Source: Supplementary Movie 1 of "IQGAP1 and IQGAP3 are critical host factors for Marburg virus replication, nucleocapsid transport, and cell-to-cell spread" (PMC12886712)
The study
The authors ask what the three human IQGAP scaffold proteins, which regulate actin among other things, do in the Marburg virus life cycle. They use Huh-7 human hepatoma cells, either expressing GFP-tagged IQGAPs or with IQGAP genes knocked out.

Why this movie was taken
To follow a tagged IQGAP and viral nucleocapsids together in living infected cells. Cells were infected with recombinant Marburg virus expressing VP30-RFP (red; labels nucleocapsids and viral inclusion bodies) and transfected with a GFP-IQGAP plasmid (green). From the order in the text this is probably GFP-IQGAP1, but the caption does not name the isoform. Time-lapse widefield microscope, 63x oil objective. Single panel, strongly magnified; scale bar 0.5 µm. There are 21 frames; the printed clock runs from 0 to about 65.8 s, so about 3.3 s apart. A thin grey line is drawn in both the first and last frames; it is probably a particle track, but this is not stated.

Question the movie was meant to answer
Where is the GFP-IQGAP signal relative to the nucleocapsid signal over time?

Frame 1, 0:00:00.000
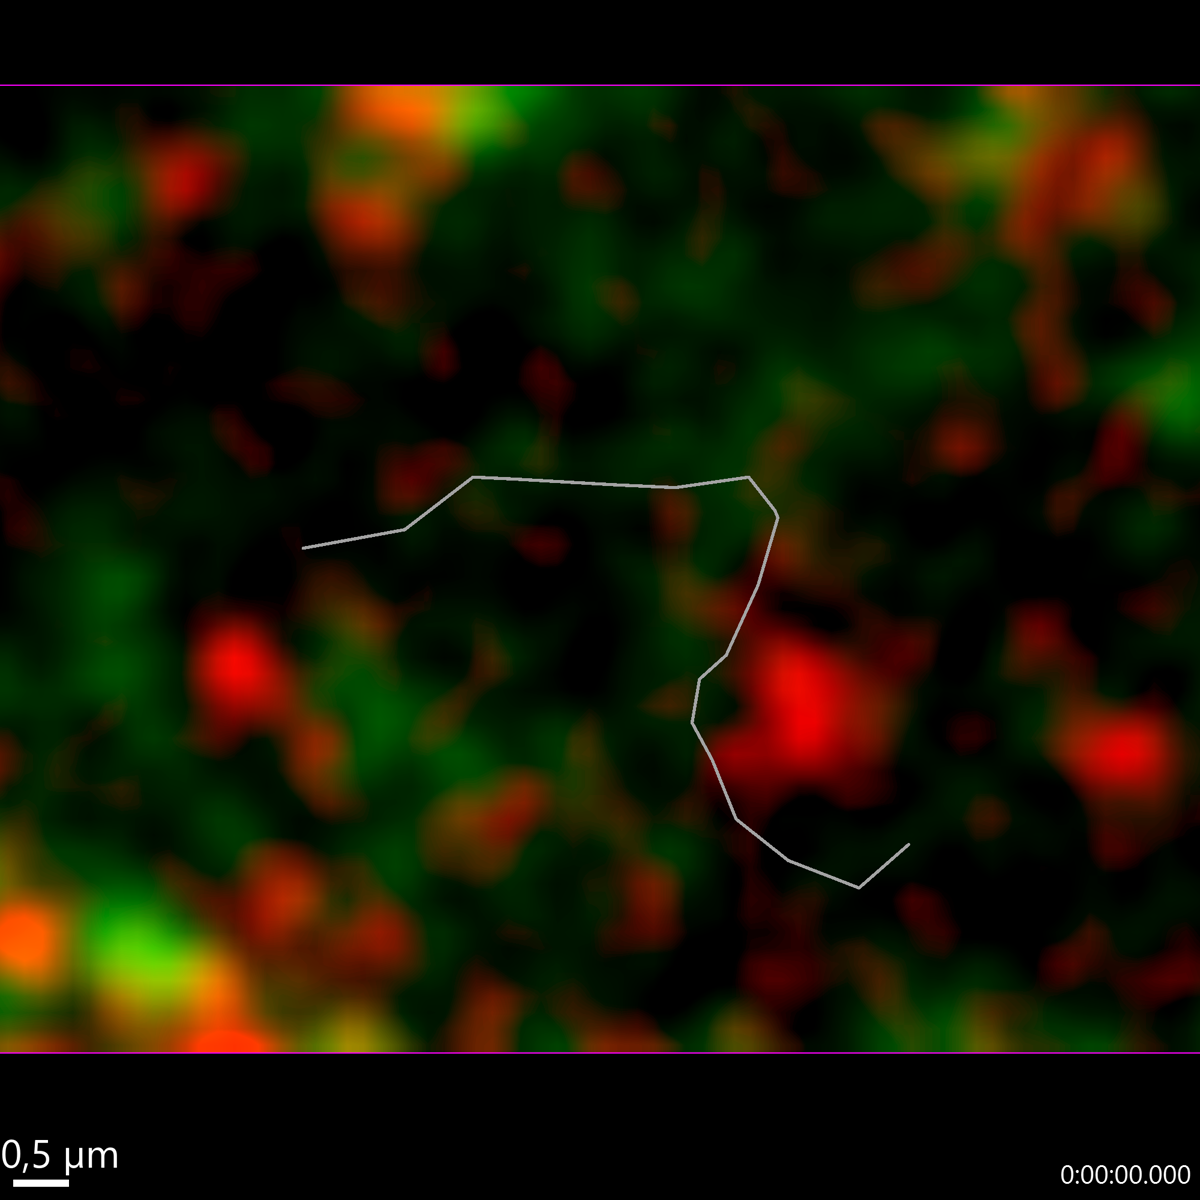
In this Marburg virus-infected hepatoma cell, viral RNA and proteins assemble into nucleocapsids, rods just under 1 µm long that carry VP30, here tagged with RFP. Other work shows that nucleocapsids form in cytoplasmic inclusion bodies, then travel to the plasma membrane on actin that polymerises at one end and pushes them, until VP40 and the glycoprotein envelop them for budding. IQGAPs are scaffolds that bind actin filaments, Rac1/Cdc42 and activators of branched actin assembly, so one could help build or steer that actin. The movie asks whether GFP-IQGAP, probably IQGAP1, stays with a nucleocapsid as it moves.

At the start, VP30 is spread among many small spots and a few brighter bodies. The largest, about 1.5 µm across, is probably a small inclusion or nucleocapsid cluster, and it carries little GFP-IQGAP. The scaffold is mostly weak and patchy through the cytoplasm, but is concentrated beside strong VP30 signal in two places at the field's edges, partly overlapping it. One widefield image cannot separate binding from chance proximity. If the line is a particle's track over the whole movie, its roughly 9–10 µm implies about 0.15 µm/s, plausible for actin-driven transport; no motion is visible yet.

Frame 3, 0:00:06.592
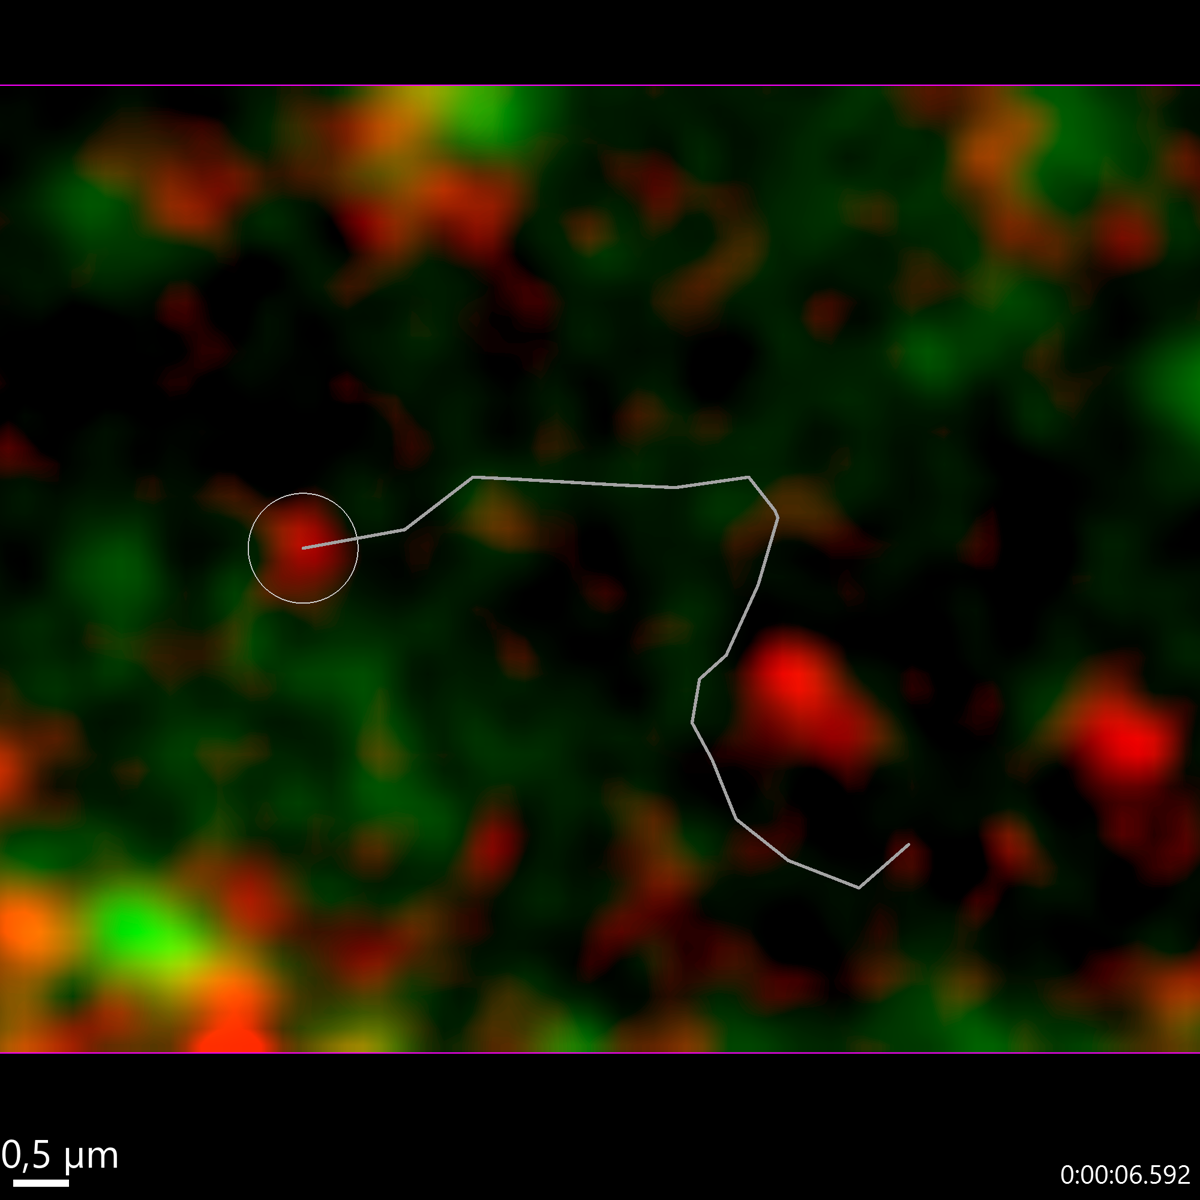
A probable nucleocapsid has begun travelling through the cytoplasm. A compact VP30 body, about 2.6 µm from the cell region richest in GFP-IQGAP, moves about 0.4–0.5 µm in the first 3.3 s and 0.9 µm in the next. That averages roughly 0.2 µm/s, consistent with actin-driven transport. Actin is unlabelled here, but in other work breaking down microtubules left Marburg nucleocapsid movement unchanged while blocking actin polymerisation stopped it (PMC6923871), so a microtubule motor is unlikely. Identity across such large steps is likely, not certain; the body's dimming may reflect tilt or loss of focus.

The circle now sits on it at the line's start, supporting a particle track. Tracking begins here, not at time zero, so my earlier speed estimate was too low.

GFP-IQGAP does not coat the traveller or lie ahead of it. Some weak scaffold lies behind, where it has just been, but patches this strong are common in the cytoplasm, so this says little yet. Its strongest patch stays beside VP30 clusters that barely move. The largest VP30 body also stays put but becomes more compact, perhaps through rearranging nucleocapsids or a focus change.

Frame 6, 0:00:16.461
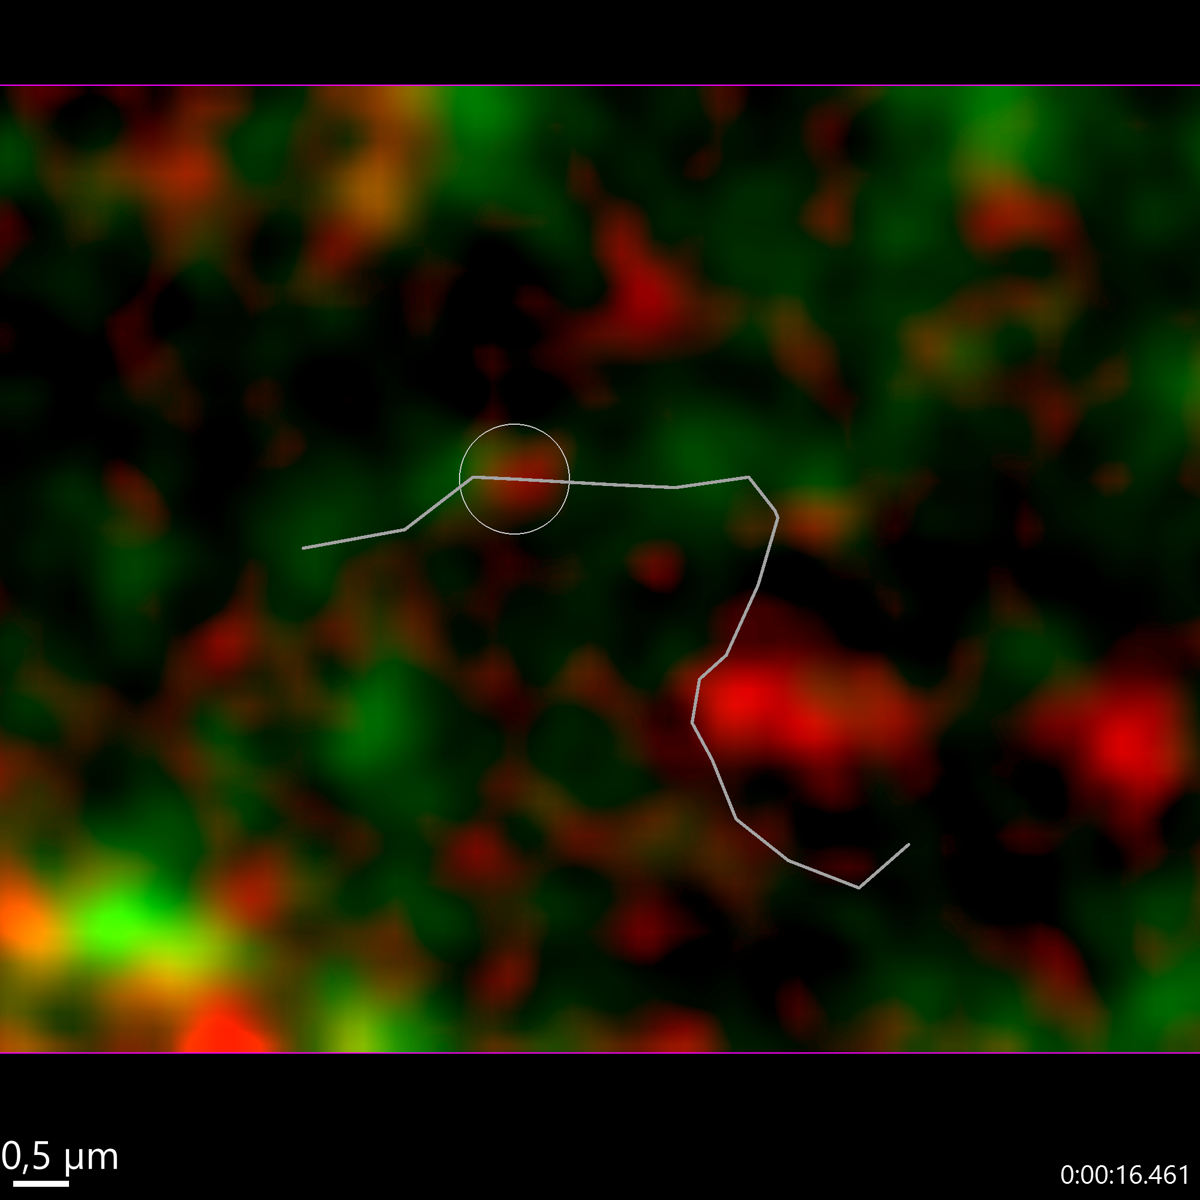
The probable nucleocapsid keeps travelling, now about 2 µm away from where its track began, and the circle following it along the line confirms that this is its track. It slows on the way: steps of roughly 0.9, 0.8 and 0.4 µm give about 0.28, 0.23 and 0.11 µm/s. Uneven speed with a small change of heading suits pushing by a growing actin tail, which depends on local filament supply, but motion out of the focal plane would also shorten the steps.

GFP-IQGAP now begins to mark the path just travelled. In all three frames scaffold behind the nucleocapsid is about 1.6 times the mean of the surrounding cytoplasm, and midway it forms a streak about 1 µm long lying along the route. Less lies ahead, and the nucleocapsid carries little at first. This looks like scaffold on a young actin tail. It is still faint, equally strong patches lie elsewhere, and a weak patch already sits further along the route, so chance overlap is not yet excluded.

A second VP30 body higher in the field also sets off, covering about 1.5 µm, with only background-level scaffold behind it. The largest VP30 body spreads again to about 2 µm, so its earlier compaction was not lasting; shifting nucleocapsids or focus could explain both.

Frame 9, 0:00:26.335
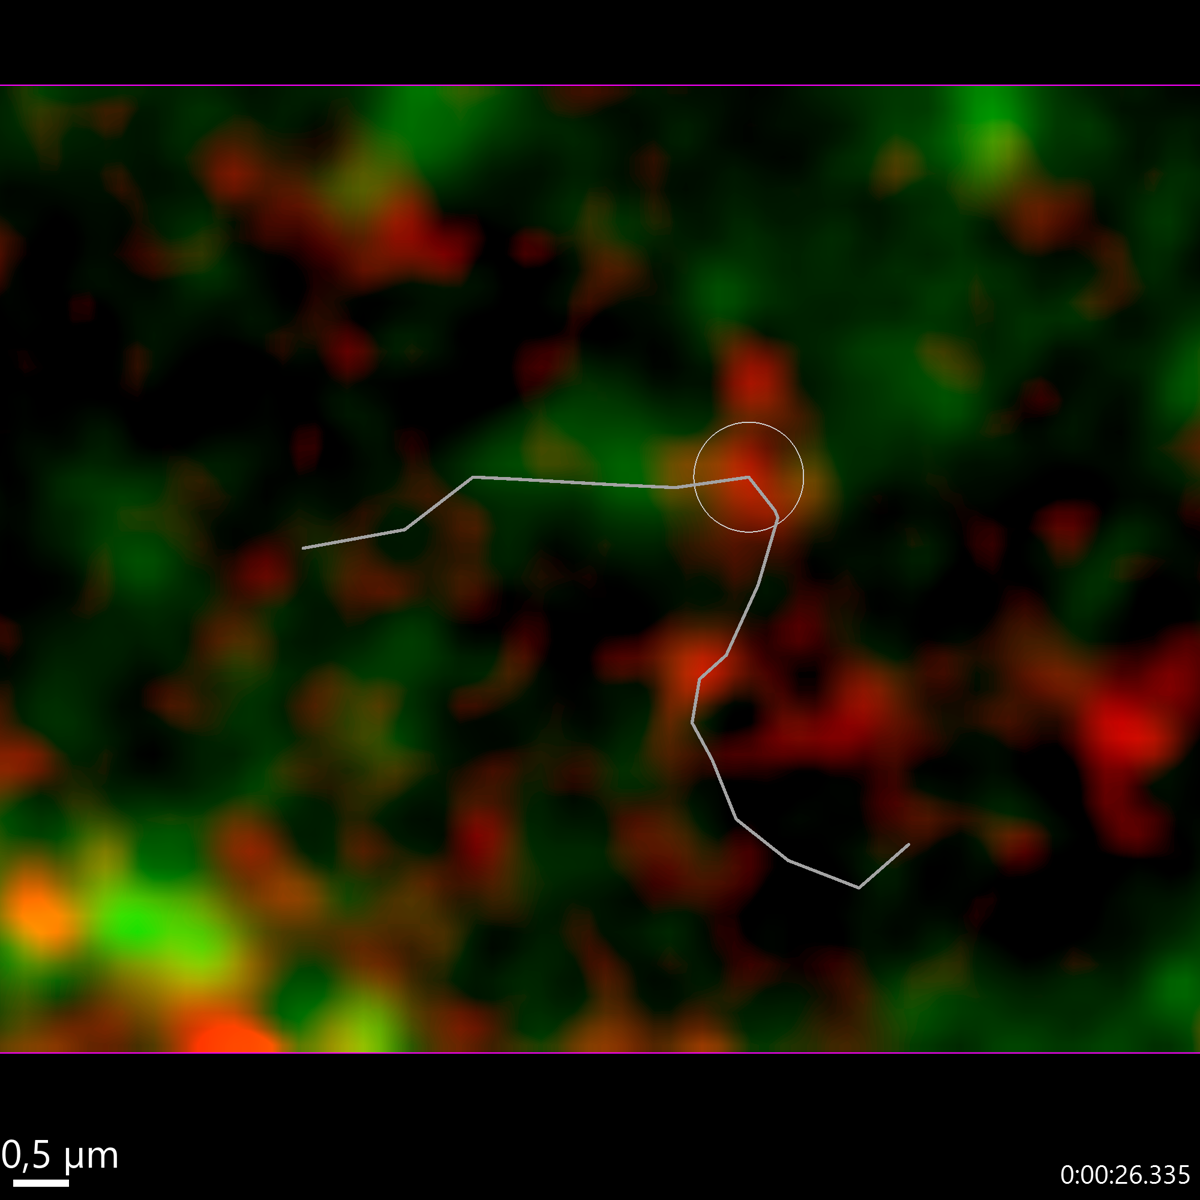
The probable nucleocapsid speeds up again, covering about 2.1 µm in 9.9 s: steps of roughly 0.9, 0.5 and 0.7 µm, or 0.27, 0.16 and 0.2 µm/s. The slowdown I noted was therefore a brief fluctuation, and propulsion remains sustained and nearly straight.

GFP-IQGAP now forms a trail behind it. At first the nucleocapsid passes through a patch with scaffold on every side, but by the end a band about 2 µm long lies along the path just travelled, two to three times the surrounding level, with little ahead. The band advances with the nucleocapsid, as scaffold on a comet-like actin tail would. Earlier live imaging saw IQGAP1 as comet tails behind moving Marburg nucleocapsids (PMC4199773). Actin is unlabelled here, and some of the scaffold was already present, so part of the band may be pre-existing.

The second VP30 body keeps coming, by now about 2.9 µm in 16 s and as fast as the tracked one, and ends within 1 µm of it, making identity less certain from here. Its own wake holds little more scaffold than the background. The largest body loosens into dimmer patches, and a compact VP30 spot separates at its edge; nucleocapsids may be dispersing locally, since its neighbour stays bright, though local focus could contribute.

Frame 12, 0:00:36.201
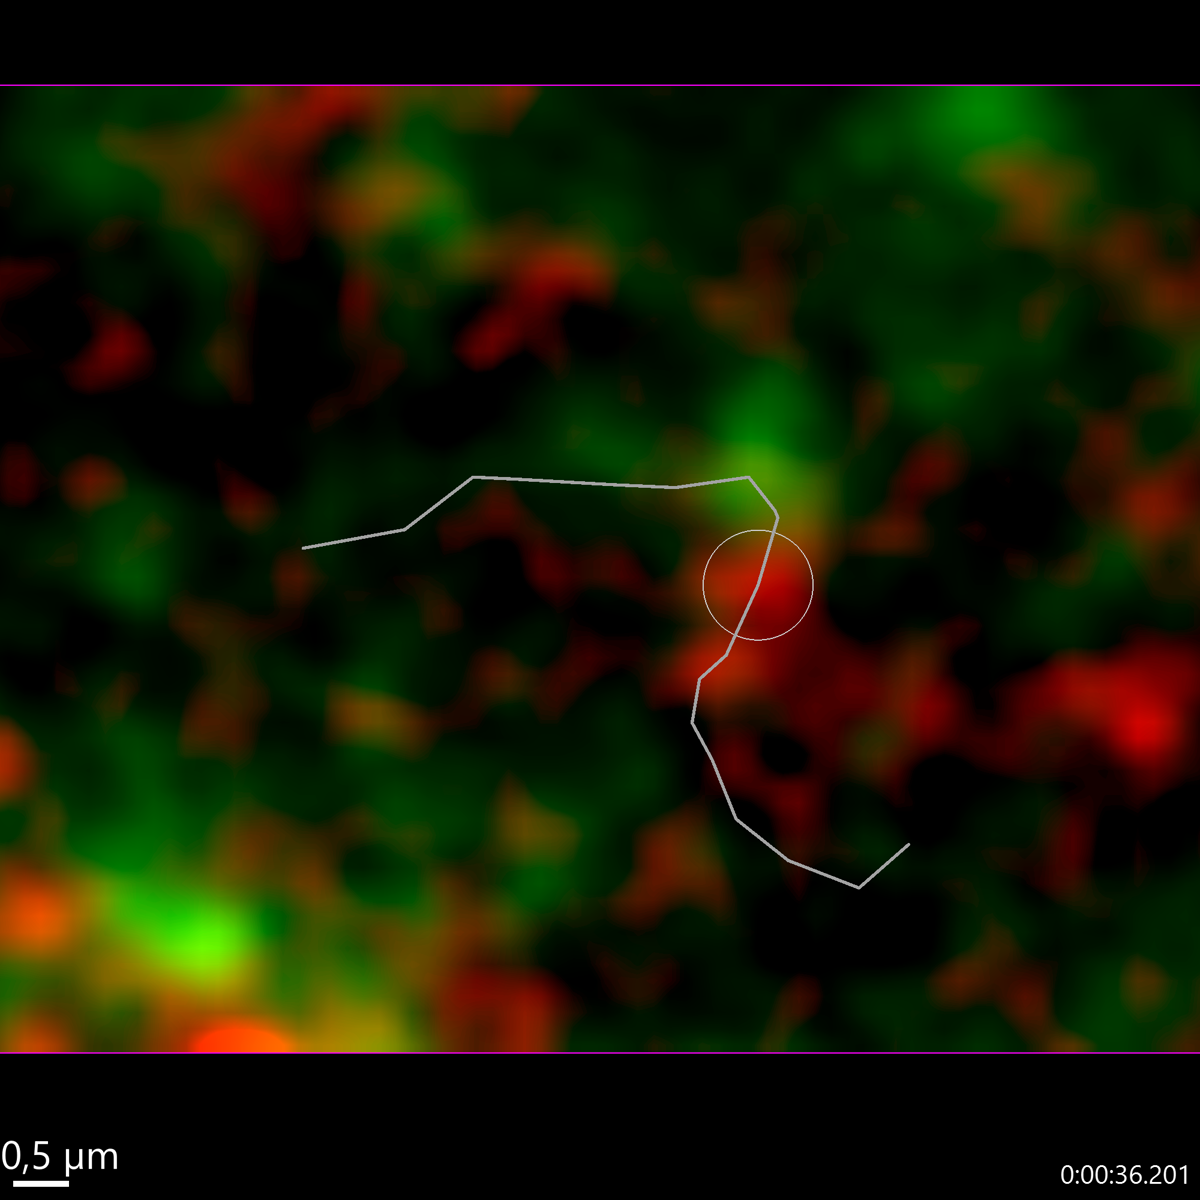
The probable nucleocapsid nearly halts, turns sharply and sets off again. It slows to a step of about 0.4 µm, then moves under 0.1 µm in the next 3.3 s, and finally covers about 0.6 µm (0.2 µm/s) on a heading roughly at right angles to its earlier run. The second VP30 body has reached the same place and can no longer be seen separately, while VP30 at the pause brightens by about a third. The two probably met or overlap, so the body that leaves may not be the one that arrived. Collision, or a tail reorganising, could have turned it; in Ebola virus, pulses of actin at the rear appear to accompany changes of direction (PMC7407605).

GFP-IQGAP stays behind throughout and brightens at the halt. Its trail runs up to the nucleocapsid during the pause, then by the end becomes the strongest scaffold patch near the track, about twice its level on arrival, with almost none ahead. Continued filament assembly behind a stalled nucleocapsid would pile up scaffold in this way. The patch also has an arm toward the route by which the second body came, so two tails may contribute.

A VP30 spot left at the edge of the largest body now lies about 0.8 µm ahead on the new heading.

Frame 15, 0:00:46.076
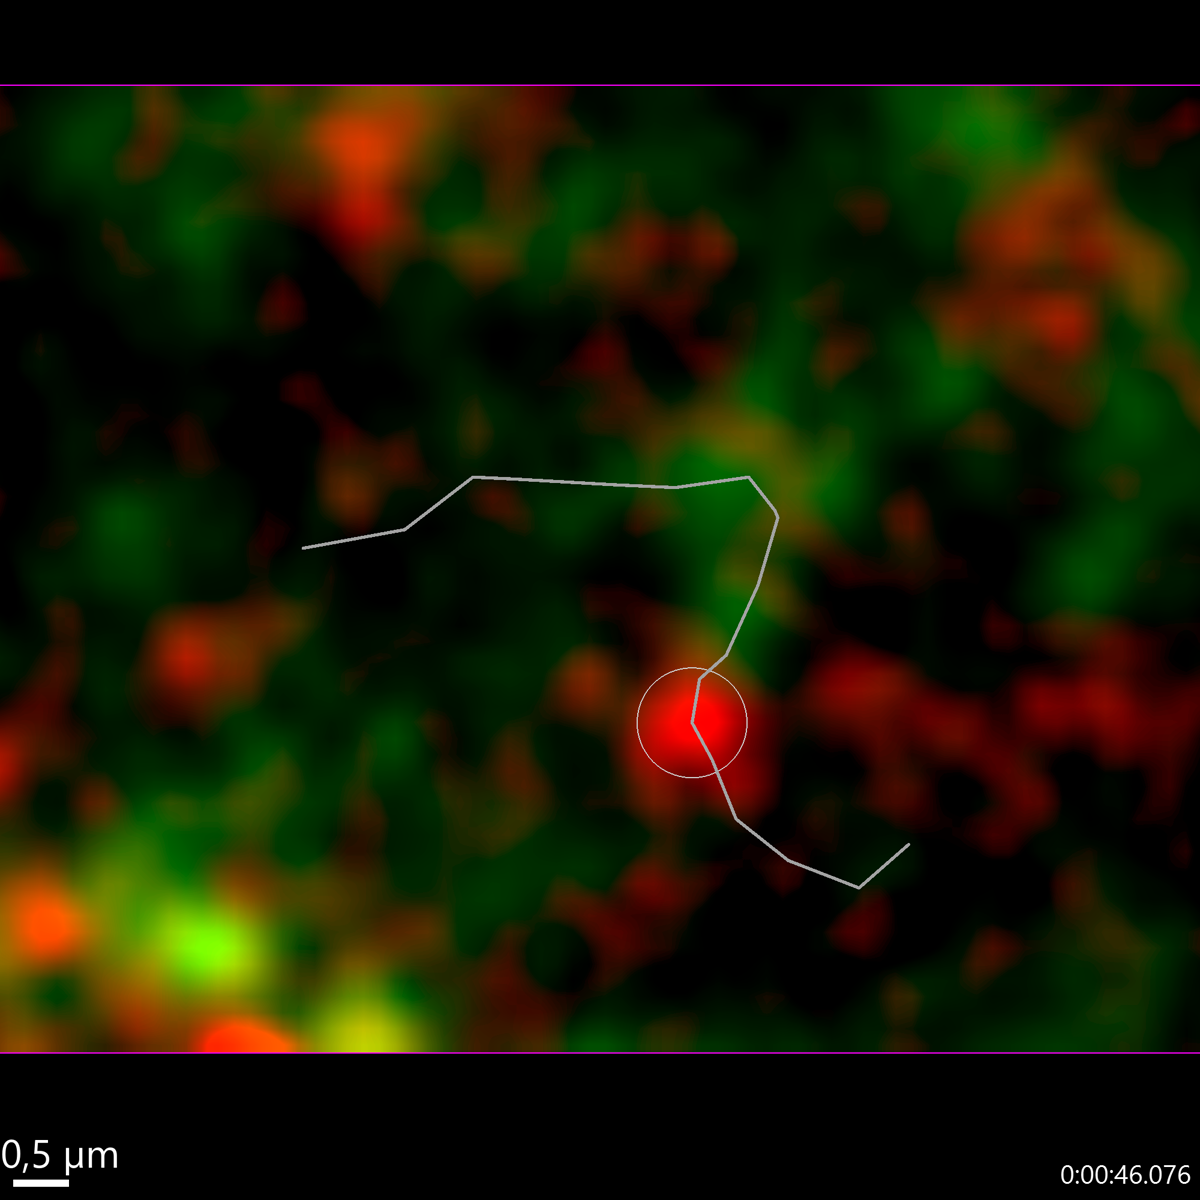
The probable nucleocapsid continues on its new heading but slows, covering about 1.4 µm in 9.9 s, with steps of roughly 0.7, 0.3 and 0.4 µm (0.21, 0.10 and 0.12 µm/s). Its VP30 signal becomes brighter, rounder and more compact as it reaches a VP30 spot that had stood on this route for about 16 s. Overlap of the two is the simplest reason, though focus or tilt toward end-on could add; a swap of identity is possible.

The brightest GFP-IQGAP does not travel with the nucleocapsid: it stays near the turn and loses about a third of its strength. Meanwhile a new band of scaffold extends from there along the path just taken. It lags briefly, leaving a short gap, and by the end reaches the trailing edge, while the VP30 body itself and the cytoplasm ahead hold almost none. This is what a tail would do if its older actin stays put and disassembles while new filaments form nearer the nucleocapsid. A cap carried on the virus would not leave its brightest part behind. With actin unlabelled, the link to filaments remains an inference.

